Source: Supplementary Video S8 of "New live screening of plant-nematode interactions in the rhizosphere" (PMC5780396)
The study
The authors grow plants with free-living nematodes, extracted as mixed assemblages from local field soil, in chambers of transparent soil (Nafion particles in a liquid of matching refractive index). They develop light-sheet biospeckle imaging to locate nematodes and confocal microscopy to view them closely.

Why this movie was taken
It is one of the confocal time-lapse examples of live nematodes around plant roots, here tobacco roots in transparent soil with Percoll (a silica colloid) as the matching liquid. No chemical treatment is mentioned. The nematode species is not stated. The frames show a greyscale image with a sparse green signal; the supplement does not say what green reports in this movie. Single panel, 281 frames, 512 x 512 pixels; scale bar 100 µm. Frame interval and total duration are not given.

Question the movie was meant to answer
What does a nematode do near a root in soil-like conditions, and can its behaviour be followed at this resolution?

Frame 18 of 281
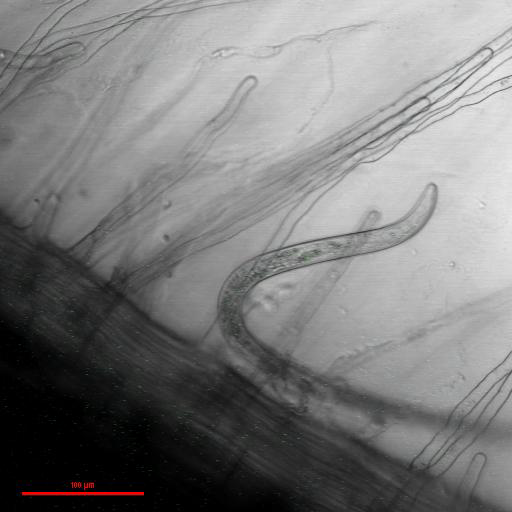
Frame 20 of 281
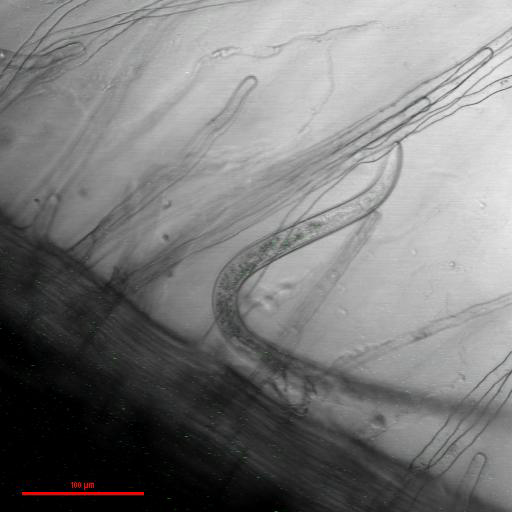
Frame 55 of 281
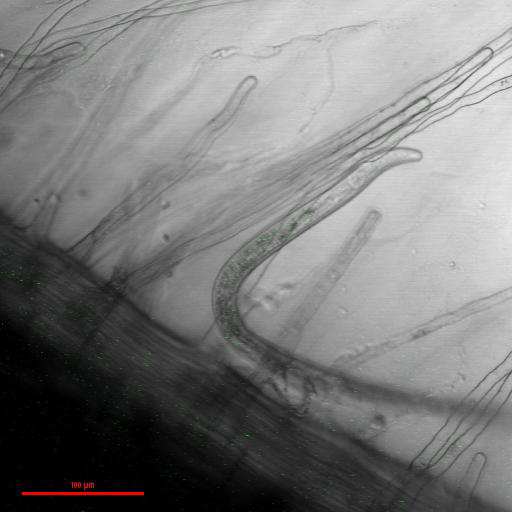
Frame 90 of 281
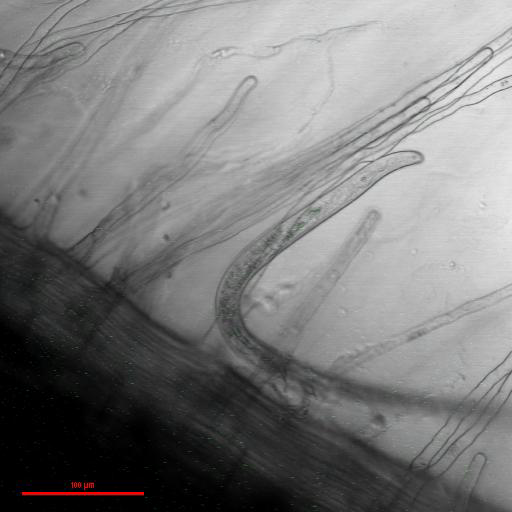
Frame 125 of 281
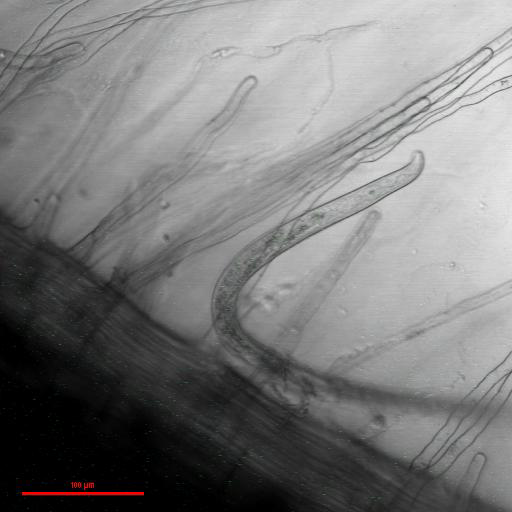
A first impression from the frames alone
The two sides of a nearly fixed bend move in a consistent pairing, and the hidden side can move first. Seen: at frame 19 the hidden limb swings outward by about 7-10 µm while the tip barely moves, and the free limb sweeps in the next step. Outward swings at 208 and 228 go with the body slipping back. Inward swings at 218 and 253 go with tipward sliding. The advances at 163-181 and 241-248, and the inward swing by frame 261 without sliding, break the rule. Inference: the worm may steer and feed its front through a held bend using muscles behind it, unlike a simple head-to-tail wave. A stiff tube levered against a contact point could give the same pairing without active drive.

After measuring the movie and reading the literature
Worm's two halves jerk together around a bend
A soil worm bent beside a root swung its blurred half and slid its visible half in the same direction pairing in 5 of 8 clear jerks, and the one strong case of the hidden half moving first can be explained by the microscope drawing each picture line by line.

First, what could not be tested: this movie has no depth stack, frame interval, documented scan direction or muscle signal, and only one worm. Claims about drive are therefore inference.

The worm lies in a U against a tobacco root, one limb in focus among root hairs, the other blurred along the root. It is mostly still and moves in jerks. The hidden limb truly swings, by about 13-14 µm outward at frame 228 and 6-8 µm inward at 210, 218 and 253, and both edges of its shadow move the same way in the steps checked. Gut landmarks slide backward at 208 and 228 and forward at 212, 218 and 253. That is 5 of 8 limb steps with the proposed pairing; two have no slide and one could not be measured. Of nine large slides, four have no comparable limb step.

So the pairing is real but not a rule. The overall correlation of 0.62 falls to 0.22 without three jerks and to zero before frame 206; rank correlation is 0.09. Ordinary mechanics of a flexible body sliding round a contact could produce it, and worms pushing off posts are known.

The bolder claim is that the hidden side moves first. At frame 19 the limb has made about 70% of its movement and the visible limb 10-16%. I therefore compared both sides in 12 jerks. The limb is clearly ahead in two (19, and less so 13), eight are similar, in one (241) the front is ahead, and at 256 the limb moves alone and then reverses. Frame 19 is the only strong case.

The image is built line by line on a resonant confocal, and the hidden limb lies lower, so it is recorded later within a frame if scanning runs downward. The completed fraction rises with row, as one shared movement would appear. A slight thinning of the body as it sweeps upward and leftover change only at the top of the worm after 210 favour top-first scanning.

Several results cut the other way. Row and body position are confounded here. Frame 13 shows a gradient steeper than skew predicts, and the limb overshoots in frame 14. Limb motion is followed by front motion one frame later more than the reverse (0.28 against 0.05). Head and tail are unresolved. The bend also moves about 11 pixels at 19-20.

The passages and figures examined report none of this. Rear-started bending would fit known distributed rhythm generators. Verdict: real coordinated jerks, probably ordinary mechanics; a rear lead is unproven and probably scan timing. Rotating the scan by 180 degrees, or a global-shutter camera, would decide.

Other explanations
1. Active rear drive steering and feeding the front. For: frame 19, a weaker lead at 13, limb-alone onset at 256, asymmetric energy lag (0.28 vs 0.05). Against: 8 of 12 jerks show no clear lead and 241 is front-first; no limb-slide correlation before 206; slides at 241 and 245 lack a matching swing. Muscle activity untested. About 15-20%.
2. Rigid lever pivoting at the contact. Against: at 18->20 the limb shifts 12-16 px along its length (about 1.5 degrees of turn) while the free limb rises 11 px near the bend and about 45-60 px farther out, so the angle opens. About 10% as the whole story.
3. Focus change only. Against: both edges move the same way by 4-16 px. Some depth change is likely. Under 5%.
4. Reverse wave from the rear. Could fit back-slips at 208 and 228; no travelling wave can be followed because the rear is blurred and leaves the frame. About 10%.
5. Head or tail. I could not identify a pharynx or stylet. If the visible tip is the tail, 'hidden side first' is ordinary head-first order. Unresolved. These readings overlap, so the figures do not sum to 100%.

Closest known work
Nearest: PMC2430527 (opened by passages). C. elegans pushes off posts and turns bending into forward motion with little slip. Same: bending against contacts coupled to sliding. Differs: free swimming with regular waves. Left as new: only the description of this pairing in one unidentified field nematode beside root hairs.
PMC5780042 (opened by passages): posterior circuits undulate with the anterior paralysed, and coupling runs both ways, so rear-initiated bending is not new in principle. Differs: optogenetics, no root or held bend.
PMC3391229 (opened by passages): curvature generated at the head and propagated back, the wave being contrasted.
PMC6201912 (opened by passages): motion parallel to the slow scanner compresses or expands a raster-scanned image; same artefact class, in retinal imaging.
PMC5780044 (search result only): separate oscillators for backward locomotion.
PMC5780396 is the source paper.

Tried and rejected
Pure defocus (edges move the same way). Duplicate or spliced frames (none). Sharp scan break from background brightness: row profiles too noisy to decide. Limb-slide lead by cross-correlation: none. Lead order across 12 jerks: 2 limb-first beyond 0.15, 8 similar, 1 front-first, 1 limb alone then reversing. The 128 and 256 fractions rest on limb changes of about 1 px net and are weak. Slide at 12-15 and 19-20: the row-258 anchor moves, so none claimed. Slide at 210: match 0.41, not used. Tip anatomy: unresolved.

